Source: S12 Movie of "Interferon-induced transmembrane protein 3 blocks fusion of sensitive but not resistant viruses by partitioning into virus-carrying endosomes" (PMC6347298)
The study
The authors tag IFITM3, an interferon-induced antiviral membrane protein found in late endosomes, with fluorescent proteins and follow single virus particles entering living human lung epithelial A549 cells, to test how the protein's location relates to virus fusion.

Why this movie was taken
It follows a single pseudovirus (HIV-1 core carrying the Lassa virus GPc glycoprotein) in A549 cells stably expressing IFITM3-imTFP1 (blue). The particle carries two markers: mCherry (red), a content marker that can leave through a fusion pore into the cytoplasm, and YFP-Vpr (green), which stays with the core and dims when the virus interior becomes acidic; red plus green looks yellow. Viruses were bound in the cold and entry started with 37°C medium. Single panel, strongly magnified; z-stacks were taken every 6-8 s. The printed clock starts within the first minute and ends at about 18.5 min; part of the movie is slowed to 0.2x. A white arrow is added by the authors. Scale bar 1.6 µm.

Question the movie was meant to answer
Where is the particle relative to IFITM3-labelled vesicles over time, and what happens to its two markers?

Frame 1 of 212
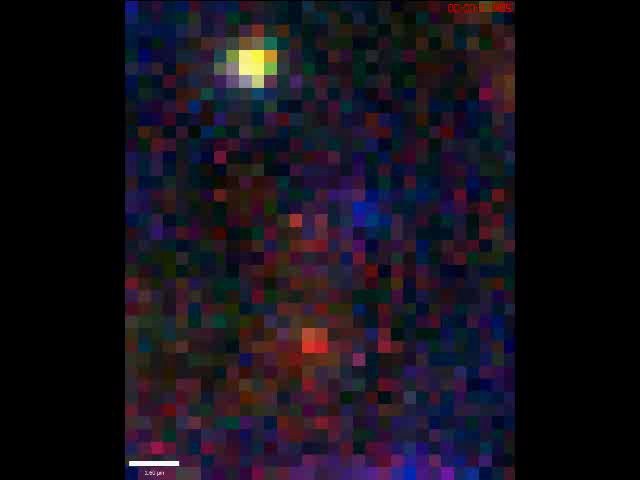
A single pseudovirus is at the start of entry into a lung epithelial cell, with its envelope closed and its interior probably still near neutral pH. Its HIV-1 core carries YFP-Vpr, mCherry fills its interior as a releasable content marker, and Lassa GPc on its envelope drives fusion. From other work, GPc binds dystroglycan at the surface, the virus is endocytosed, and acidification lets GPc engage LAMP1 and fuse with a late endosomal membrane. IFITM3 sits in late endosomes and, against sensitive viruses such as influenza, blocks the opening of a fusion pore; arenaviruses largely escape it [PMC3974867]. The experiment asks whether this particle avoids IFITM3 compartments or fuses despite them. YFP dimming would mean that protons have entered the particle; with Lassa GPc this happens when the viral membrane becomes leaky in an acidic endosome, before fusion [PMC10406333]. mCherry loss with YFP-Vpr retained would report a fusion pore, and YFP recovery would report re-neutralisation through contact with cytosol.

Now both markers are strong and coincide in one compact spot, so the particle has kept its contents. IFITM3-imTFP1 is faint, with a small patch a few micrometres away and more signal farther off, and no clear IFITM3 vesicle encloses the virus. Whether it is still on the plasma membrane or in an early endosome cannot be told. A weaker mCherry-channel spot lacking clear YFP is probably cellular autofluorescence or another particle.

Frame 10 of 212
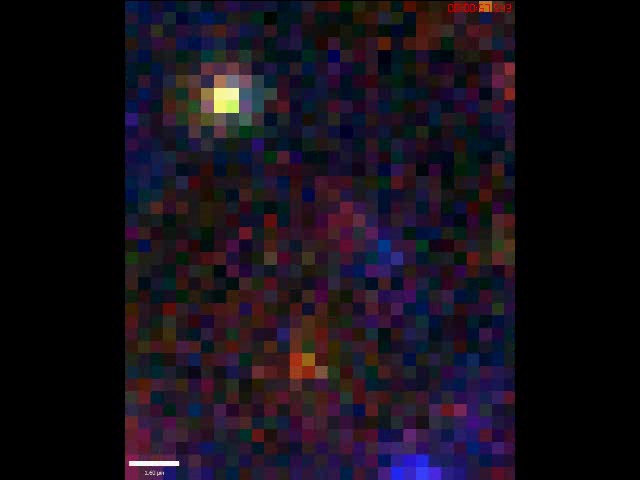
The virus particle is now being moved actively by the cell. It stayed nearly still at first, jumped about 1.6 µm toward the cell region with the stronger IFITM3 signal, paused, then reversed by about 3 µm and came partway back, all within roughly a minute. The weaker mCherry-channel spot barely moved, so this is not drift of the cell. Steps of a micron or more within one 6-8 s interval, with reversals, suggest an endosome pulled along microtubules by dynein and kinesin. The particle has therefore probably been internalised already, although carriage on a moving surface protrusion is not excluded.

A faint IFITM3-imTFP1 patch lay against the virus early on, then sat apart from it after the jump. The pale rim now could be renewed contact, but sequential channel capture can offset moving objects, so a shared compartment is not shown. mCherry and YFP-Vpr remain together without a sustained drop in either, giving no sign of a fusion pore or marked acidification.

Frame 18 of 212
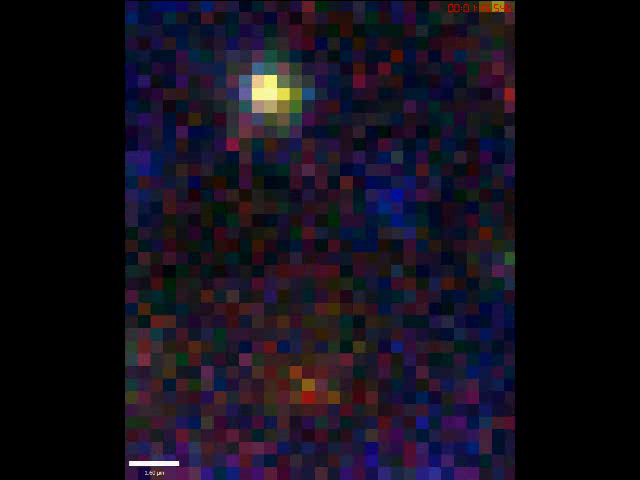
The virus particle slows from long jumps to short steps. Its carrier first moved back about 0.5 µm, then ran about 1.4 µm within 8 s, and after that crept by 0.1 to 0.4 µm at a time, ending about 1.4 µm from where it was at the last note. That fits a small endosome carried in a short motor-driven run and then loosely tethered or jostled in the cytoplasm; the track alone does not separate these.

The faint IFITM3-imTFP1 patch, probably a small group of vesicles, also shifted, and its gap to the virus narrowed from roughly 6 to 4.5 µm. They remain clearly separate, so this need not be directed approach. The weak imTFP1 fringe on the particle has stayed with it but changes side. Channel offset of a moving object would shift it like this. A little IFITM3 in the carrier's own membrane and some bleed-through from YFP are both still possible.

mCherry and YFP-Vpr both stay strong and together, so there is still no sign of content release or marked acidification.

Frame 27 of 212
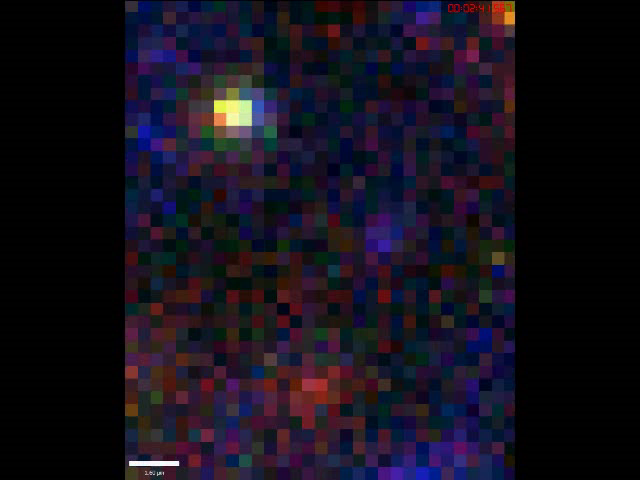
The virus particle is still being carried or jostled in short steps of about 0.4 to 0.6 µm, and its direction turns from step to step. It covered roughly 2 µm of path for a net shift of about 1.4 µm. The turning favours a small endosome in loosely constrained cytoplasm, or one making brief motor-driven runs with frequent detachment, over sustained transport along one microtubule.

The IFITM3-imTFP1 patch shifted by about 1 µm on its own course, and its gap to the virus widened from about 5 to 6 µm. The earlier narrowing was therefore probably chance. The weak imTFP1 fringe now tends to lie behind the moving particle, which favours motion between channel exposures over a touching IFITM3 vesicle, though it does not rule out a trace of IFITM3.

YFP-Vpr and mCherry stay bright and together, with only step-to-step flicker. The particle shows neither a fusion pore nor sustained acidification by about 2 min 40 s, as expected if it has not yet reached a strongly acidic late endosome.

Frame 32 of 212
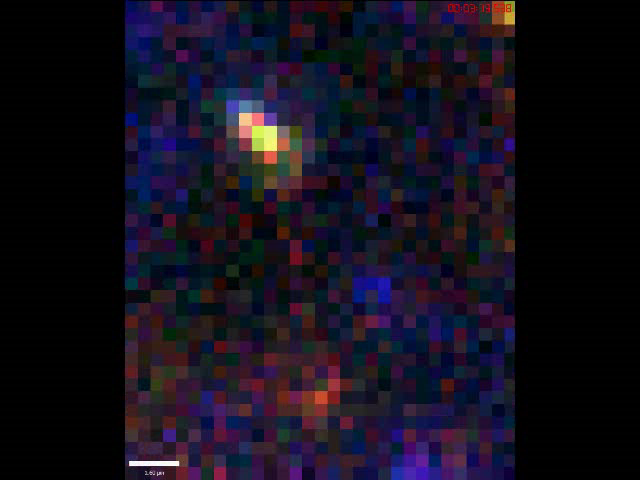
The cell holds the virus particle nearly in place, then moves it again. The particle shifted only about 0.4 µm over some 24 s, then went roughly 0.9 µm between the last two time points, about 8 s apart. A pause followed by a run fits an endosome whose motors re-engage a microtubule, or one released from a brief tether; a single step cannot separate these. The particle now looks stretched along its path, with mCherry at both ends of the YFP-Vpr signal and imTFP1 at the trailing end. Motion between channel exposures would produce this, so it is not evidence that the core has parted from its contents.

The IFITM3-imTFP1 patch travelled about 1.7 µm on its own course, mostly while the virus was nearly still, and remains about 6 µm away. This supports separate carriers. Both viral markers stay strong, so neither content release nor sustained acidification has appeared by about 3 min 13 s.

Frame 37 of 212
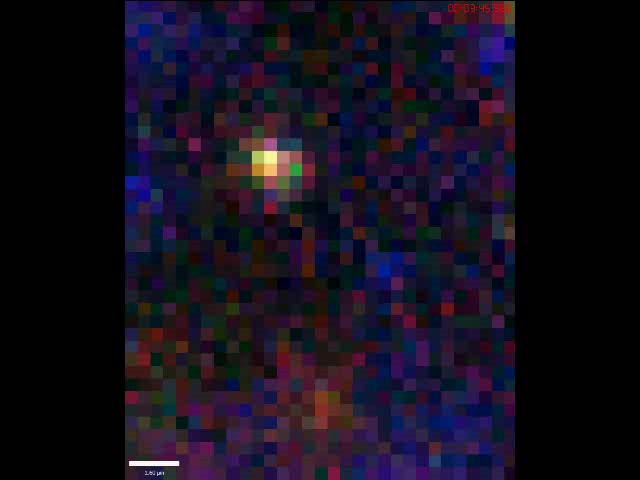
The cell reverses the virus particle's direction. Its carrier first moved about 0.7 µm, then turned back along nearly the same line and overshot its earlier position, covering about 0.9 µm in the last 8 s and ending roughly 1 µm from where it was. Back-and-forth motion along one line fits a small endosome shuttling on a single microtubule with dynein and kinesin alternating, more than the random turning seen earlier, but three steps are too few to exclude jostling.

The IFITM3-imTFP1 patch drifted about 0.8 µm, and the gap to the virus fell from about 6 to 5 µm; similar narrowing has already reversed once, so this is not evidence of approach. The faint imTFP1 fringe briefly lay on the particle's leading side, so the earlier idea that it trails the motion now looks less secure.

mCherry and YFP-Vpr remain together and mCherry is undiminished, so there is no fusion pore by about 3 min 46 s. YFP-Vpr has slipped to about four-fifths of its early strength relative to mCherry at all the time points of this interval. That is a small loss, which slight proton entry or bleaching could cause, so acidification is not yet shown.

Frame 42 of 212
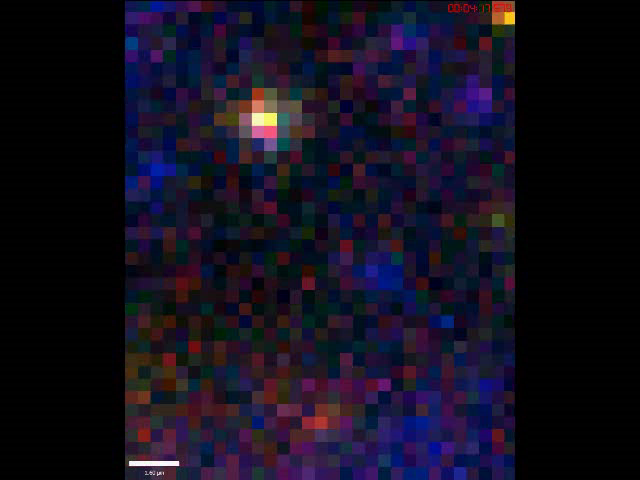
The cell moves the virus particle out and back, then faster. Its carrier took two steps of about 0.7 µm in one general direction, the second across a longer, roughly 16 s gap, then jumped about 1.8 µm in 8 s on a partly reversed course, ending about 1.3 µm from where it began. That last step is the longest since the early jumps and is best explained by a motor-driven run. Because the path turned rather than retracing itself, shuttling on one microtubule now looks less likely than switching between tracks or detaching and re-engaging.

The IFITM3-imTFP1 patch followed so far wandered slightly, and its gap widened to about 6 µm. Another patch on the opposite side is closer, about 3.7 µm after the jump, but still clearly separate. The particle's changing fringe again gives no firm evidence of IFITM3 contact.

mCherry stays level, so there is no content release by about 4 min 18 s. YFP-Vpr holds at roughly three-quarters to four-fifths of its early strength relative to mCherry and has not come back. The small loss is therefore lasting, and mild proton entry or partial bleaching would each explain it.

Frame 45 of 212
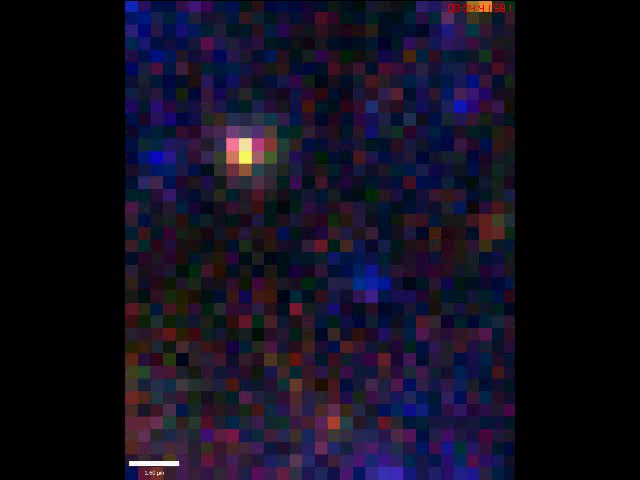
The cell holds the virus particle nearly still, then moves it toward an IFITM3-imTFP1 patch. The particle shifted only about 0.3 µm over some 8 s, then went about 1 µm over the next 16 s. That is slow on average, so a short motor-driven run between pauses and release from a loose tether both remain possible.

The move brought the particle closer to the faint IFITM3 patch on its near side, from about 3.7 to 2.8 µm. Most of the narrowing came from the virus, as the patch moved only about 0.4 µm. The two remain separate, and earlier approaches have reversed. The other patch still lies about 6 µm away.

YFP-Vpr now looks more tightly confined than mCherry, with mCherry-rich edges, and its total signal has dropped further, to about 70% of its early strength relative to mCherry. This continues a slow decline that began about a minute and a half ago. It fits protons starting to enter the particle, although bleaching of YFP could contribute. mCherry is retained, so no fusion pore is evident by about 4 min 42 s.

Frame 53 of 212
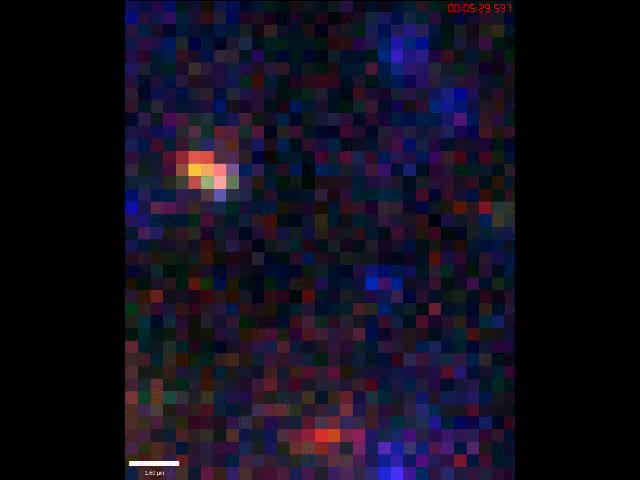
The cell keeps shuffling the virus particle back and forth without delivering it to an IFITM3 compartment. Its carrier moved about 0.6 and 0.9 µm in successive 16 s gaps, doubled back about 0.9 µm in 8 s, then went roughly 1.1 µm sideways, ending about 1.4 µm from where it started. Short runs that turn or reverse fit a small endosome that keeps switching motors or tracks, though loose jostling could contribute.

The nearby IFITM3-imTFP1 patch came within about 1.8 µm, then the gap reopened to roughly 2.6 µm, so this approach also failed to become contact. The imTFP1 tint on the particle briefly strengthened and faded, giving no lasting sign of a gain of IFITM3 in its membrane.

YFP-Vpr keeps weakening relative to mCherry, to about 60% of its early strength. Single time points vary, but the total signal does not return to its former level, while mCherry stays level. Protons therefore probably leak into the particle in a mildly acidic endosome, with some bleaching of YFP possible. mCherry stays with the core, so no fusion pore is evident by about 5 min 30 s.

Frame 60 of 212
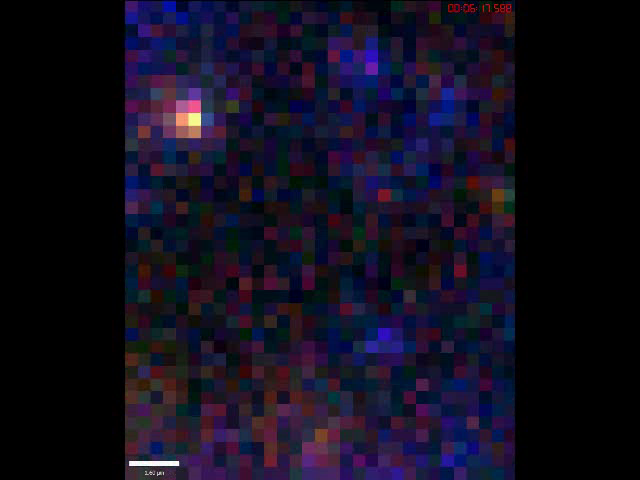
The cell carries the virus particle about 2 µm farther along its path in 48 s. Its carrier stepped roughly 0.7 µm, stalled or doubled back, then made a run of just over 1 µm in the last 16 s. At one time point the particle looked stretched to almost 2 µm, with mostly mCherry at one end and both markers plus imTFP1 at the other, but 8 s later it was compact again. Content lost through a pore would not gather back, so fast movement between channel exposures is the likelier cause. This fits an endosome pulled in bursts by motors.

The nearby IFITM3-imTFP1 patch came to about 2 µm, was about 3 µm away 8 s later, and then became too faint to follow with confidence, while more distant patches drifted on separate courses. IFITM3 vesicles and the virus carrier still behave independently.

YFP-Vpr ends the interval with a small bright centre, but its total signal holds at about 60% of its early strength relative to mCherry. The loss is therefore lasting, as partial acidification of the particle interior would produce, with bleaching as a possible contributor. mCherry is retained, so no fusion pore is evident by about 6 min 18 s.

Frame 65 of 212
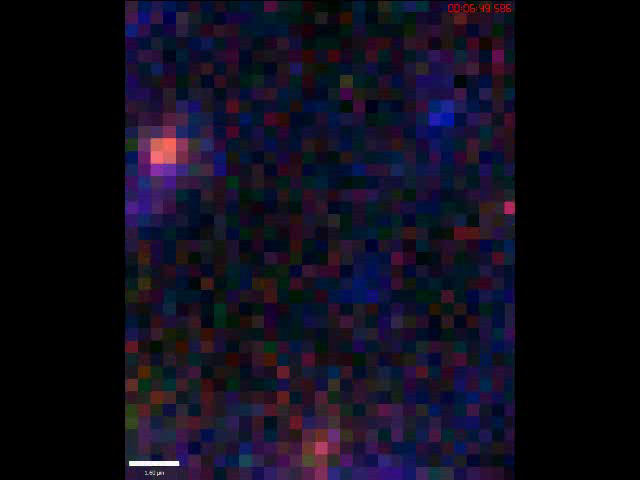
The virus interior is probably acidifying more strongly as its carrier draws close to an IFITM3 compartment. YFP-Vpr, already reduced to about 60% of its early strength relative to mCherry, falls stepwise to about 40% over 32 s, until mCherry dominates the particle at 6 min 50 s. Quenching of YFP by protons would do this. In other work on Lassa GPc, the viral membrane itself becomes leaky in acidic endosomes early in their maturation, as GPc begins its fusion-related shape change [PMC10406333], so the drop may also mark that step. mCherry, too large for such a leak, remains compact and level, so no fusion pore is evident.

The carrier still moves in turning steps of roughly 0.8 to 0.9 µm, for a net shift of about 1.4 µm. An IFITM3-imTFP1 patch, probably the nearby one, came from about 3 to about 2 µm between centres, and its faint signal now reaches the particle's edge. This is the most suggestive approach since the start, perhaps docking or passing overlap. The strong imTFP1 spot beside the particle at 6 min 34 s changed side by the next time point, so shared membrane is not shown.

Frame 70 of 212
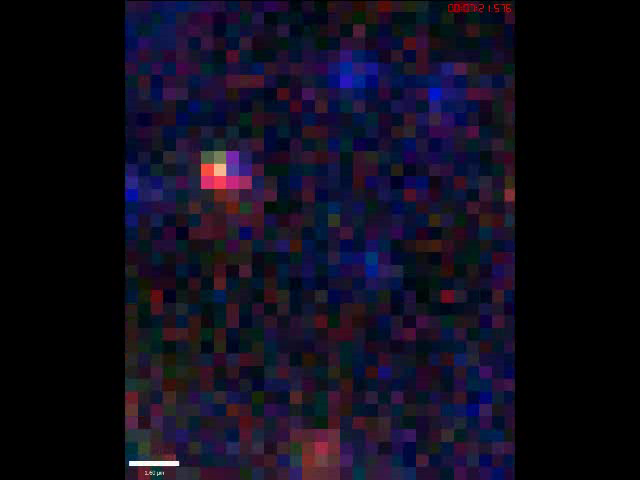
The cell pulls the virus particle away from the IFITM3-imTFP1 patch, so the close approach was a passing encounter rather than docking or fusion of the two compartments. The carrier barely moved for 8 s, with the patch about 1.4 µm away, then ran about 1 µm in the next 8 s and another 1.1 µm over 16 s. The patch stayed behind, and the gap reopened to about 3 µm. This again fits a motor-driven endosome independent of IFITM3 vesicles. The imTFP1 tint at the particle's side changes position each time and returned to its earlier strength after the encounter, so the particle did not visibly gain IFITM3.

YFP-Vpr stays low, at about 40% of its early strength relative to mCherry through the whole interval. It gathers into a small spot off-centre from mCherry at the end, an offset that motion between channel exposures can produce, but its total does not rise. The acidification inferred at the last drop has therefore persisted. mCherry stays strong and compact, so no fusion pore is evident by about 7 min 22 s.

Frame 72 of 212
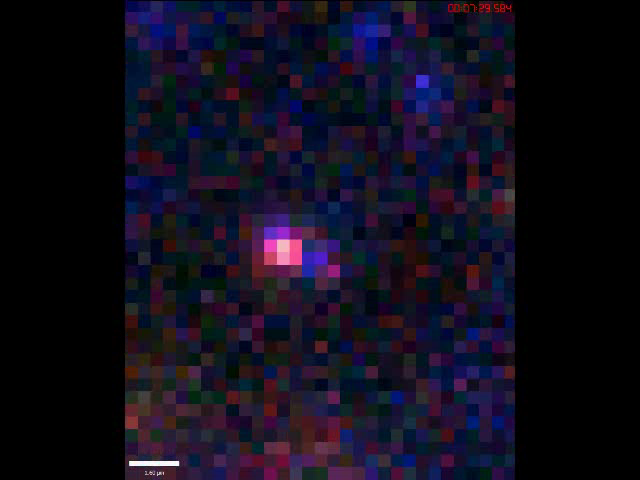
The cell carries the virus particle about 3.2 µm in a single 8 s interval, at least 0.4 µm/s, the longest step since the early jumps. That speed fits dynein- or kinesin-driven transport along a microtubule and is hard to explain by jostling. The other patches shifted less and in different directions, so the whole cell did not drift.

The run leaves the earlier IFITM3-imTFP1 patch well behind and brings the virus beside another imTFP1 spot, about 1 µm between centres. This is possibly the faint patch that lay ahead of it, though identity across one step is uncertain. imTFP1 also borders the particle on a second side and tints its core, and its signal on the particle about doubles. It could mean docking, or IFITM3 in the carrier's own membrane, but overlap in passing or fast motion between channel exposures could also produce it; persistence must decide.

YFP-Vpr remains weak relative to mCherry, at about 35% of its early strength, so the particle interior has probably stayed acidic during the run. mCherry stays compact and strong, so no fusion pore is evident by about 7 min 30 s.

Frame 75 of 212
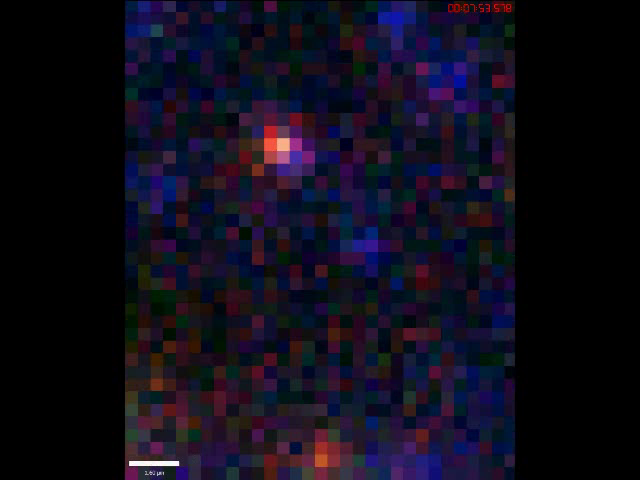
The cell carries the virus particle away from its latest IFITM3-imTFP1 neighbour, so that meeting was also mostly transient. The carrier shifted only about 0.4 µm in 8 s beside the imTFP1 signal, then went roughly 3 µm over the next 16 s, an average near 0.2 µm/s that fits another motor-driven run. The neighbouring patch, probably the same one, moved only about 1 µm on a different course, and the gap opened to about 4 µm. Stable docking is therefore unlikely.

A smaller imTFP1 signal nevertheless arrived with the particle, on the same side as during the pause and about as strong as before the encounter. It may be a second IFITM3 vesicle that travelled along, or a little IFITM3 in the carrier's own membrane. That side is also the trailing one, so motion between channel exposures could still explain its position.

YFP-Vpr stays at about a third of its early strength relative to mCherry, so the particle interior has probably remained acidic. mCherry stays compact and bright, so no fusion pore is evident by about 7 min 54 s.

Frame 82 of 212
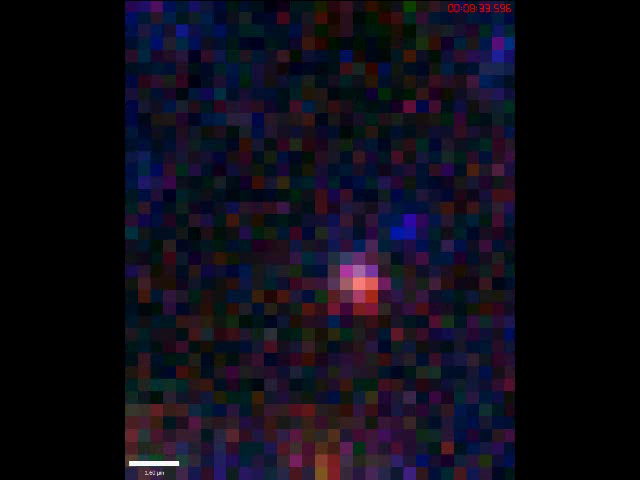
The cell transports the virus particle about 5 µm in 40 s, almost all in one general direction, the most sustained directed movement so far. Its carrier crept roughly 0.9 and 0.7 µm in successive 8 s intervals, then covered about 2.6 µm in 16 s and 1.5 µm in the last 8 s. That acceleration to nearly 0.2 µm/s fits motors re-engaging a microtubule. The IFITM3-imTFP1 patch ahead moved only about 1.3 µm on another course; the virus closed the gap from about 4 to 2.3 µm, but they remain separate.

The imTFP1 signal beside the particle lasted one more time point, then disappeared from that side, which weakens the idea of a second vesicle travelling along. A weak imTFP1 tint instead overlies the core over the last 24 s and shifts to the trailing edge now. It is about as strong as when YFP-Vpr was three times brighter, so bleed-through from YFP is unlikely to be its main source, and a little IFITM3 in the carrier remains possible.

YFP-Vpr stays at roughly 30 to 45% of its early strength relative to mCherry, so the interior has probably been acidic for about two minutes. mCherry stays compact and bright, so no fusion pore is evident by about 8 min 34 s.

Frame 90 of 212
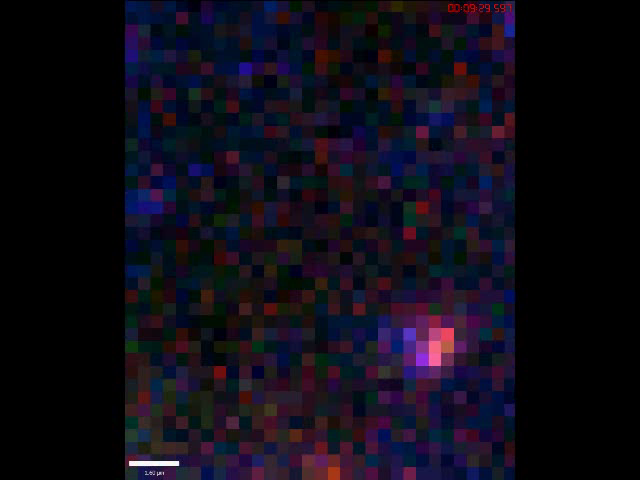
An IFITM3-imTFP1 compartment has now probably reached the virus particle's carrier, in the closest association of the last minute. The carrier moved away by about 0.9 and 0.7 µm, doubled back roughly 1.1 µm, then ran about 2 µm and a further 1 µm, ending some 3 µm from its earlier position. The neighbouring IFITM3 patch first fell 3 to 3.5 µm behind. A signal probably belonging to it then appeared about 1.7 µm away, and imTFP1 now lies directly against the particle while the patch's former site is empty. Both carriers may have been pulled along the same microtubule region, and they may be docking. However, the imTFP1 changed sides and now trails the motion, so passing contact or channel offset remains possible, and shared membrane is not shown.

YFP-Vpr stays low and slips further, to about 25 to 30% of its early strength relative to mCherry, despite a small bright centre at one time point. The interior was thus probably acidic before this IFITM3 compartment arrived. mCherry stays compact and strong, so no fusion pore is evident by about 9 min 30 s.

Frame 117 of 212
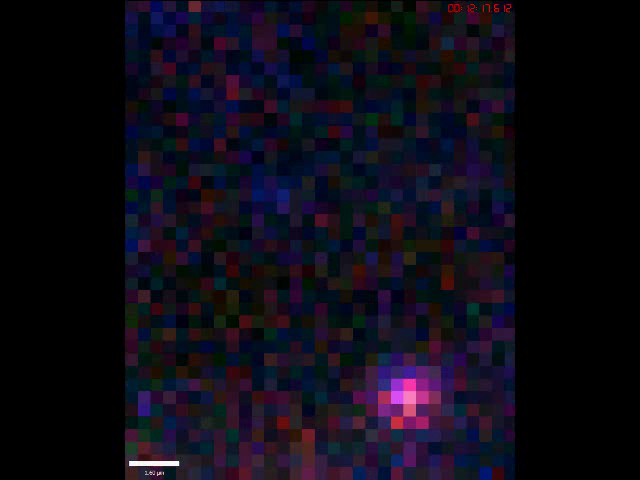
The virus particle now probably travels in, or firmly attached to, an IFITM3-containing endosome. Its carrier took turning steps of about 0.3 to 1.5 µm, covering at least 11 µm for a net shift of about 2 µm, and imTFP1 stayed on or beside it at every time point for almost 3 minutes. The imTFP1 signal on the particle also rose to nearly twice its former level within the first 16 s and stayed high, whereas earlier encounters separated within about a minute. The imTFP1 peak lay mostly within 0.6 µm of the particle centre, still changing sides, and at 11 min 54 s it is displaced by about 0.8 µm, so channel offset blurs the geometry. Fusion of the two compartments is likely but not distinguishable from stable docking.

YFP-Vpr stays weak, at about 20 to 40% of its early strength relative to mCherry, leaving a small residual core. The interior has therefore probably stayed acidic since before the IFITM3 compartment joined, so joining it was not needed to start acidification. mCherry remains compact and bright, so no fusion pore is evident by about 12 min 18 s. The particle is probably in the acidic, IFITM3-positive setting where restriction could be tested.

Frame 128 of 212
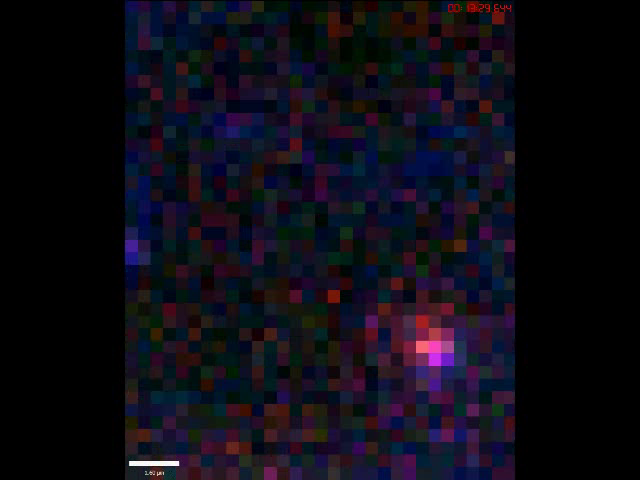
The virus particle remains associated with the IFITM3-imTFP1 compartment, which now favours a lasting attachment or shared endosome over another passing encounter. The carrier shifted less than about 0.6 µm over the first 24 s, moved roughly 1 µm in the next 16 s, then slowed to about 0.4 µm per 16 s. imTFP1 moved with it throughout, extending the association to about 4 minutes. A brief motor-driven run between pauses would fit, though these sparse steps do not exclude jostling.

imTFP1 lay on the leading side before the faster step, then behind it, and stayed off-centre by about 0.4 to 0.6 µm on one side while the particle was slow. Channel offset from motion alone explains that less well, so a docked neighbour or patchy IFITM3 on one endosome is plausible, although the distance is close to what this image can resolve.

YFP-Vpr remains weak, without a bright recovery, still consistent with an acidic interior. mCherry persists as a compact spot, so no fusion pore is evident by about 13 min 30 s.

